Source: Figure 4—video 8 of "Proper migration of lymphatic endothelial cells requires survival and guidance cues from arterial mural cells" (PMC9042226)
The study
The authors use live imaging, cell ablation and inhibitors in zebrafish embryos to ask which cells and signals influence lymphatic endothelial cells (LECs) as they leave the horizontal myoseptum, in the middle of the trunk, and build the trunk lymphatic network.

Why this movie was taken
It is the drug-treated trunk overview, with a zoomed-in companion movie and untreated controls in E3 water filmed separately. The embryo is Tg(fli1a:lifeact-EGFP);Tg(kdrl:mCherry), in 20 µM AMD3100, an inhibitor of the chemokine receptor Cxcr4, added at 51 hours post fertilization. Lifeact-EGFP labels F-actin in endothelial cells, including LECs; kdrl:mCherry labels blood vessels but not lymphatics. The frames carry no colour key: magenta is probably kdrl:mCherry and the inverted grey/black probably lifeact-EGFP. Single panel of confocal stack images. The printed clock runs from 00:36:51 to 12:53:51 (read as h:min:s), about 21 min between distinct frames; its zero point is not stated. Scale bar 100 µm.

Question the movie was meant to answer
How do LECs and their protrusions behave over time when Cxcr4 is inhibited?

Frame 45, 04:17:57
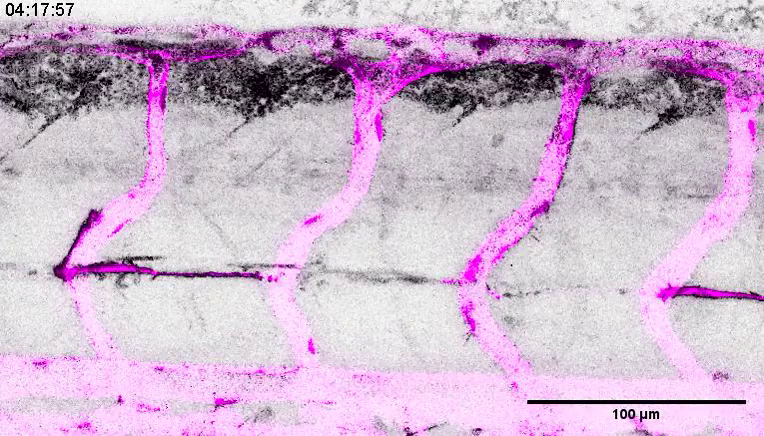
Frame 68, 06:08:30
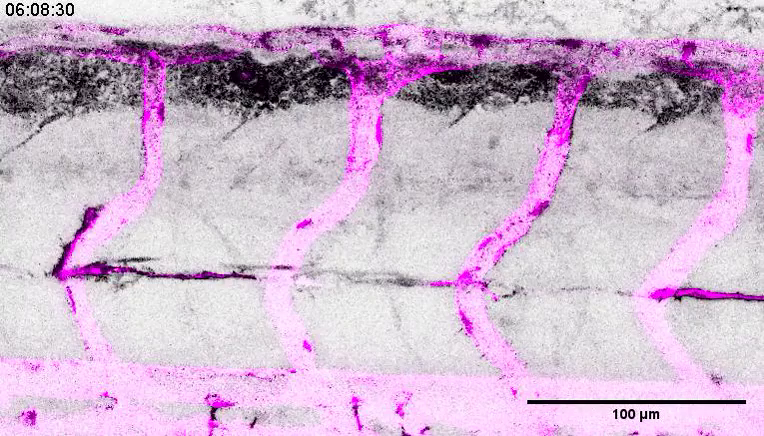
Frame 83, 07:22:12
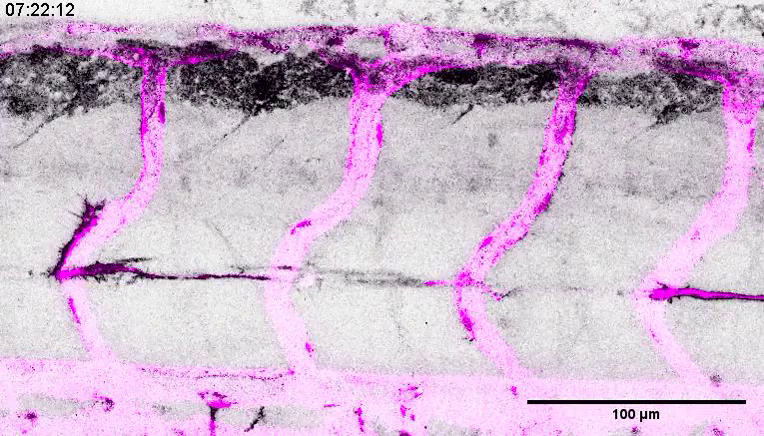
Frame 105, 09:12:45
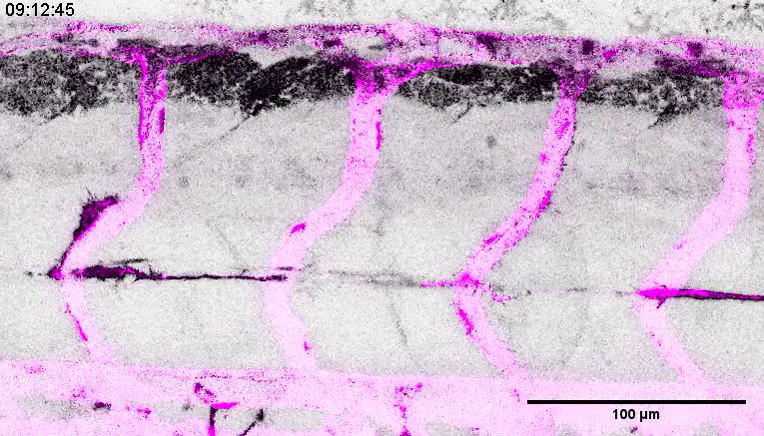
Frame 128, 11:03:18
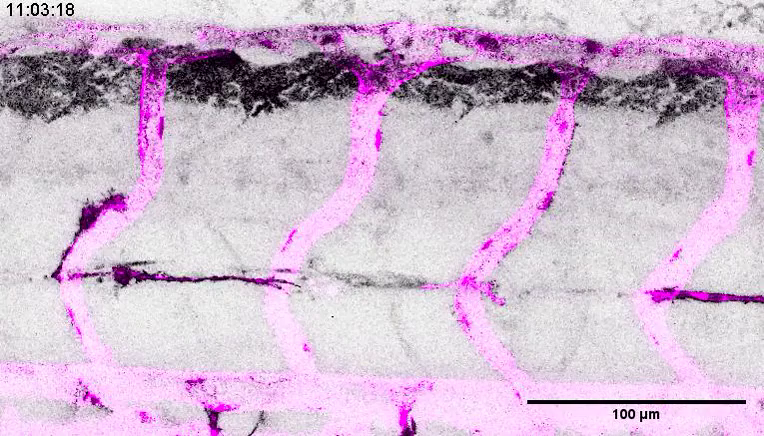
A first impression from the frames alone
A blood-endothelial domain with a sharp front advances ventrally down the first vessel while the LEC candidate climbs toward it. Seen: the dorsal part of the first vessel holds an mCherry-dense domain whose lower edge becomes sharp, with a thin line crossing the vessel around 07:59-08:36. That edge then descends, ending roughly 15 µm (visual estimate) ventral to where dense signal stopped early on. A dark spindle-shaped profile on one wall, perhaps a nucleus-bearing bulge, also moves ventrally from about 03:41. Known: endothelial cells often migrate against flow, and intersegmental vessels remodel toward arterial or venous identity at about this age. Inference: blood endothelial cells are entering from the dorsal vessel and rearranging in a perfused vessel. If the vessel is an artery this is upstream migration. The notes treated the vessel as a passive track, so track remodelling could affect how far the LEC climbs.

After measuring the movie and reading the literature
Artery lining cells creep down as lymphatics climb
In one drug-treated zebrafish embryo, bright profiles in the lining of three trunk arteries slide slowly downward while a lymphatic cell climbs the outside of one; this happens in some but not most arteries of the other embryos checked, and cells entering such arteries from the dorsal vessel were already described at earlier stages.

What is missing comes first: this movie has no nuclear marker, flow record or arterial reporter, so where the moving cells come from, and whether they move against flow, is untested.

Trunk lymphatic cells climb arteries usually treated as fixed tracks. The first reader saw the lining of one such artery moving the other way. That movement is real for part of the movie. In vessel 1 the dorsal domain first draws back, then its lower edge descends about 19 µm by about 10 h. A spindle-shaped body on one wall moves about 14 µm in 9 h, and thin lines resembling cell borders cross the vessel at the edge. Drift is under 3 pixels. Against it, the edge then blurs: from first to last frame the net shift is 1, 8 or 23 pixels depending on threshold.

Two further corrections apply. The overlay is additive, so strong magenta needs high lifeact-EGFP, and an mCherry difference cannot be read from it. And the early dense stretch is partly a narrow segment, which widens from about 8 to 13 µm.

Vessel 1 is not special here: 4 of 4 tracked bodies in three pale vessels descend. Elsewhere it is not the rule. In four other embryos 4 of 10 bodies move ventrally: 1 of 2 in AMD3100, 2 of 3 in E3 without drift correction, 0 of 1 in the E3 lifeact embryo and 1 of 4 nuclei in DMSO. No other embryo shows the sharp front. Pooled, that is 5 of 6 with drug and 3 of 8 without, from hand-picked bodies; a drug effect is neither shown nor excluded.

The best reading, about 65%, is that endothelial cells slide from the dorsal junction into the artery. Spreading of a cell already at the junction is the main rival. Whether this limits lymphatic climbing is untested; the lymphatic cell never meets the edge, and in three vessels of other embryos lymphatic cells appear to pass descending cells.

Figure 4E prints this vessel and the descent is visible there, but its arrowheads mark lymphatic filopodia; passages read discuss only lymphatic cells. The nearest paper, PMC8918813, reports that between 26 and 44 hpf arterial vessels gain cells exclusively from the dorsal vessel, with mean ventral motion. PMC6737902 shows ventral polarity. What is left as new is the age, beyond 51 hpf, in a handful of cells, set against PMC6294260, which found no migration in arterial ISVs. It is a modest extension of a known behaviour.

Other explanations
1. Elongation or spreading of a cell already at the ISV-DLAV junction, without net entry: about 20%. For: the front outruns the spindle (3 vs 1.5 µm/h) and partly retreats or blurs by the end. Against: the body itself moves about 14 µm.
2. Calibre change only, with the lining redistributing: about 9%. For: width grows 18 to 28 px and explains much of the initial dense stretch. Against: the later front descends with a border line in an already wide vessel.
3. Focus, drift, bleaching or display scaling: about 4%. Against: drift at most 2.7 px; bodies move by different amounts in the same frames. Display does mislead about which channel is dense.
4. EGFP switch-on in stationary cells: about 2%. Against: discrete body and border displacement.

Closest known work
Nearest: PMC8918813 (opened passages). Lifeact and nuclear imaging, 26-44 hpf: aISVs gain cells exclusively from the DLAV, 1-2 cells into 60% of aISVs; mean motion -0.6 µm/h. Same process. Left as new: age (imaging from 51 hpf), single-body rates of 1.5-3 µm/h, drug present.
PMC6737902 (opened passages): 60% of aISV ECs polarise ventrally against flow; cells stay or move slightly ventrally, 32-54 hpf. Same direction, smaller movement.
PMC6294260 (opened passages): upstream EC migration in venous ISVs, none found in arterial ISVs. Related mechanism; contrary for arteries.
Searches for a Cxcr4 link and later aISV migration found nothing closer.

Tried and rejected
Unconstrained right-wall peak tracking jumped between the dense top and the spindle; a seeded tracker replaced it, so seeds are hand-picked. It jumped onto the LEC in E3 vessel 1 and was redone with a wall constraint. Vessel 3 has no readable descending edge; E3 vessel 4 kymograph failed segmentation. In DMSO, the upper vessel-3 nucleus was lost late after moving no more than image drift; vessels 1 and 4 nuclei stayed at 95-96 and 108-111 px while the image drifted down about 16 px. Pixel shifts in videos 2, 4 and 10 were not converted to µm. Video 2 drift correction was not run: it would have needed the last call, kept for filing. An AMD3100 vs E3 rate comparison was rejected: too few cells. The LEC-top search began at y 185, close to the values found (188-191), so these may be slightly clipped. My first version said the drug is not required and that LEC limitation was unsupported; both are now stated as untested.

